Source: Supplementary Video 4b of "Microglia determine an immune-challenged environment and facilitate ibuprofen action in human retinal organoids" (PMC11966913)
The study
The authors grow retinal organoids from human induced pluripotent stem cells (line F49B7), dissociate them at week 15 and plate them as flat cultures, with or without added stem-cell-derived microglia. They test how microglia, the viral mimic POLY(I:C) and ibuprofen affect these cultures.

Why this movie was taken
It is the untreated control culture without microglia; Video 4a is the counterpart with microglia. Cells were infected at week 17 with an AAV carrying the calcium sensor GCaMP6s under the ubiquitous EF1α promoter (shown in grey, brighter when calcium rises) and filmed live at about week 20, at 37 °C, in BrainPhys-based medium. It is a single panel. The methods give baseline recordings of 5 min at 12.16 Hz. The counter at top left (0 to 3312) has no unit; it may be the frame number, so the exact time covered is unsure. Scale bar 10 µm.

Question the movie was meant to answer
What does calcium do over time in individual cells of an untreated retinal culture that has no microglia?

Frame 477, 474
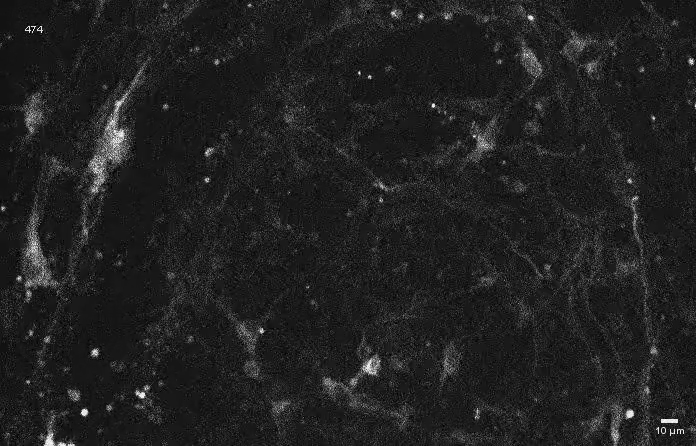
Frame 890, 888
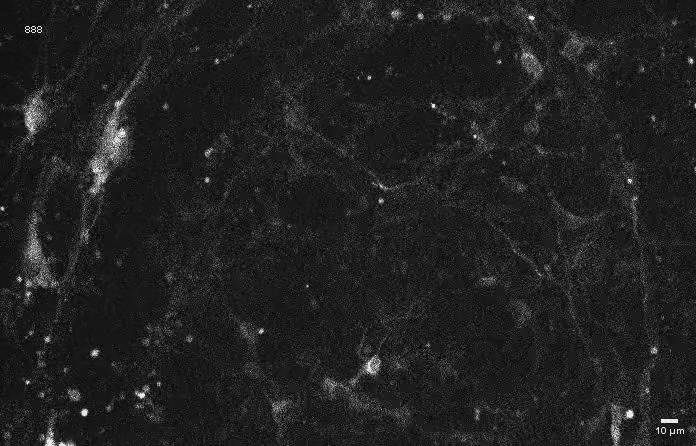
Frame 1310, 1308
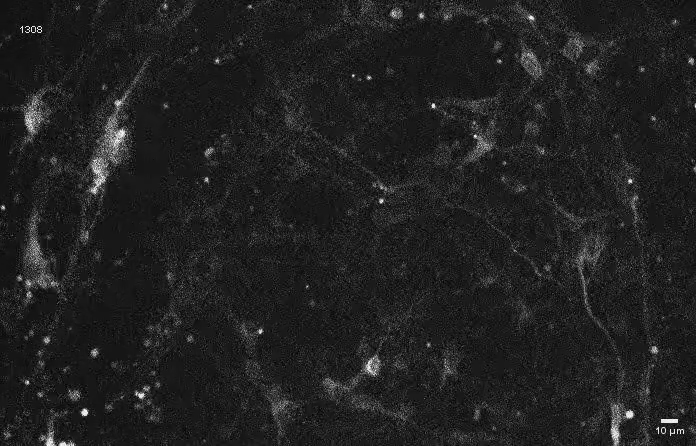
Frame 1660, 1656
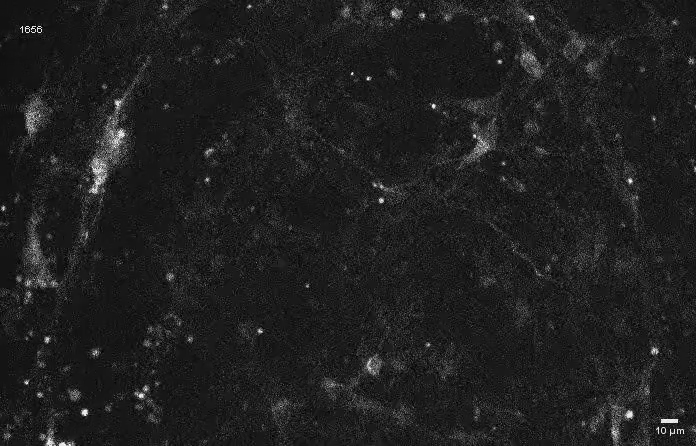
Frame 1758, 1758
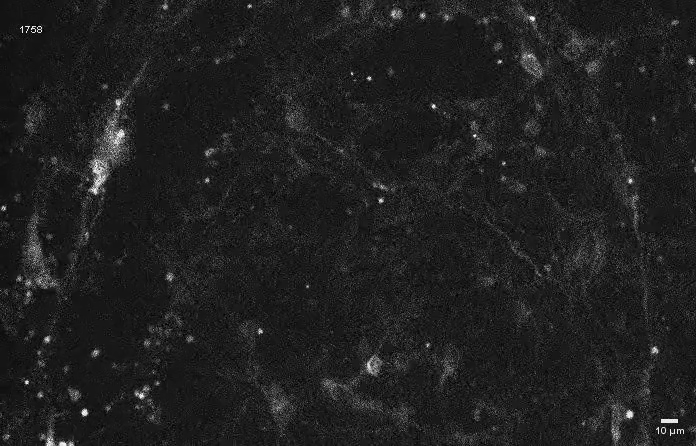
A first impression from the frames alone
Distant co-active group with an asymmetric relation between members. Frames and notes: far-corner onsets fall within about 2 s of triangular-cell onsets in 9 of 11 cases, where about 3 are expected by chance, while cells lying between them keep other schedules. The triangular cell also fires without the far corner (about 468, 822, 1836, 2355), so the far-corner cell behaves more like a follower than an equal partner. Inference: a sparse long axon, a common unseen driver or a threshold-limited synapse fits better than a wave passing through neighbours. Selective long-range grouping in a flat, dissociated retinal culture without microglia would be worth knowing about.

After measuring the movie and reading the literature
Two distant retinal cells repeatedly fire together
In a flat culture of human retinal cells, one neuron at the field's edge fired within about a second of a small cell group 0.3 mm away on 10 of its 12 calcium events (about 2 expected by chance), while the two cells lying directly between them kept other schedules.

Most cells in this culture keep their own calcium rhythm, but one small group keeps common time across about 0.3 mm. The triangular cell, its rounded partner and a faint neighbour fire together, and a cell in the far upper corner joins them: 10 of its 12 onsets fall within 1.2 s of a triangular onset, against 1.9 expected (p = 3e-6; 0.0009 corrected for 276 pairs), 6 of 6 in the first half and 4 of 6 in the second.

The weak points come first. Strict detection leaves 6 of 11 matches (p = 0.0008), loose detection gives 11 of 12. A blind scan ranked this group first and second of 183 far pairs, but only corner with faint neighbour passed correction, and a harsher correlation null passed none. Drift and flicker do not explain the match.

It is not a wave. The two cells on the connecting line match the corner cell in 0 of 7 and 3 of 24 events, at chance. Two cells off the line show nominal matches that I do not claim.

The long edge fibre belongs to the corner cell: it stays dark on all seven triangular-only events and lights on both corner-only events. The map follows it to about (290,90), still 120 µm or more from the triangular group, so no contact is seen.

The asymmetry is not established. Seven triangular and two corner events are unmatched (p = 0.18), and unequal rates alone would give that. Eight of ten lags put the triangular cell first, but the median, 0.38 s, is below the sampling step. The event near 468, quoted as triangular alone, is shared. An unseen common driver fits at least as well as a leader and follower.

Selective distant pairing is not confined to this movie. In Video 4a, which has microglia, two cells about 0.13 to 0.15 mm apart correlate at 0.61 where shifted traces never exceed 0.21, in both halves, while a cell beside one of them does not. That is one clear case in four other movies; it was chosen after a scan, and Video 7 is ambiguous. The absence of microglia is therefore not needed.

Mechanism is untested. The authors' TTX and glutamate results fit synapses but were not obtained on this pair. The paper reports only per-cell frequency and amplitude. Small synchronised groups are known in dissociated human cerebral organoids; the retinal setting and the selective distance are what remain. Full-rate data and stimulation of one member would decide direction.

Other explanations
1. Common unseen driver: about 50% overall. For: lags near zero, misses on both sides, both cells in a cropped field. Not tested.
2. Triangular cell drives the corner cell (first reader's asymmetry): about 25% overall. For: 8 of 10 lags positive; averaged half-rise 0.84 s triangular, 0.68 s rounded body, 1.13 s corner. Against: below or near one sample and dependent on rise speed; one lag -10 frames; 2 corner-only events; 7 v 2 not significant, and 17 v 12 events alone produce such asymmetry; the strongest triangular jump measured (91) drew no corner event. Two misses come 90 and 92 frames after a corner event, which may be refractoriness, but another corner event came 98 frames after one. The remaining 7% of the 82% is other sparse paths.
3. Chance or selection among pairs: about 8%; see the failed null in a check. The Video 4a pair argues against this being a one-off.
4. One cell or weak gap-junction coupling: about 5%; 9 unmatched events exclude a single electrically continuous cell, not weak coupling.
5. Wave through neighbours: about 3%; c397 and d482 on the line are at chance.
6. Imaging artefact: about 2%.

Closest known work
Nearest, opened: PMC6739638. Dissociated human cerebral organoids imaged with calcium show small groups of synchronised cells early, then synchronised bursts with individual activity; CNQX blocks the bursts; long-range fibres are proposed. Same: dissociated human organoid culture, co-active sub-groups among independent cells. Differs: cerebral tissue, mainly field-wide bursts, and in the passages read no traced distant pair. Left as new: the retinal preparation, and a selective pair 0.3 mm apart with in-between cells at chance and the fibre assigned to one member.
PMC13107059 (abstract only): dissociated cerebral organoids gain functional connectivity on electrode arrays.
PMC3426566 (abstract only): inferring excitatory links from calcium imaging of cultures.
PMC9988258 and PMC6508742 (abstracts only): retinal waves, which spread across tissue.
Eight searches of titles and abstracts found no account in dissociated retinal organoids; that is weak evidence of absence.

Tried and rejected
Uncorrected traces with a high threshold missed small late triangular events. Edge fibre as the triangular cell's axon: rejected, silent on 7 of 7 triangular-only events. My earlier "no repeat" verdict: withdrawn, because the event filter removed fast or faint cells; the Video 4a pair then showed up. An earlier statement that fourteen quiet regions lay between the cells was too loose: only c397 and d482 lie near the line. The earlier fibre span of 230 µm is corrected to about 215 µm. Four significant far pairs in Video 5 after the drug had weak correlations (0.34 to 0.40), were not analysed before brightness correction and left no testable region afterwards, so they are unresolved, probably flicker. Loss of pair coupling under blockers could not be measured.

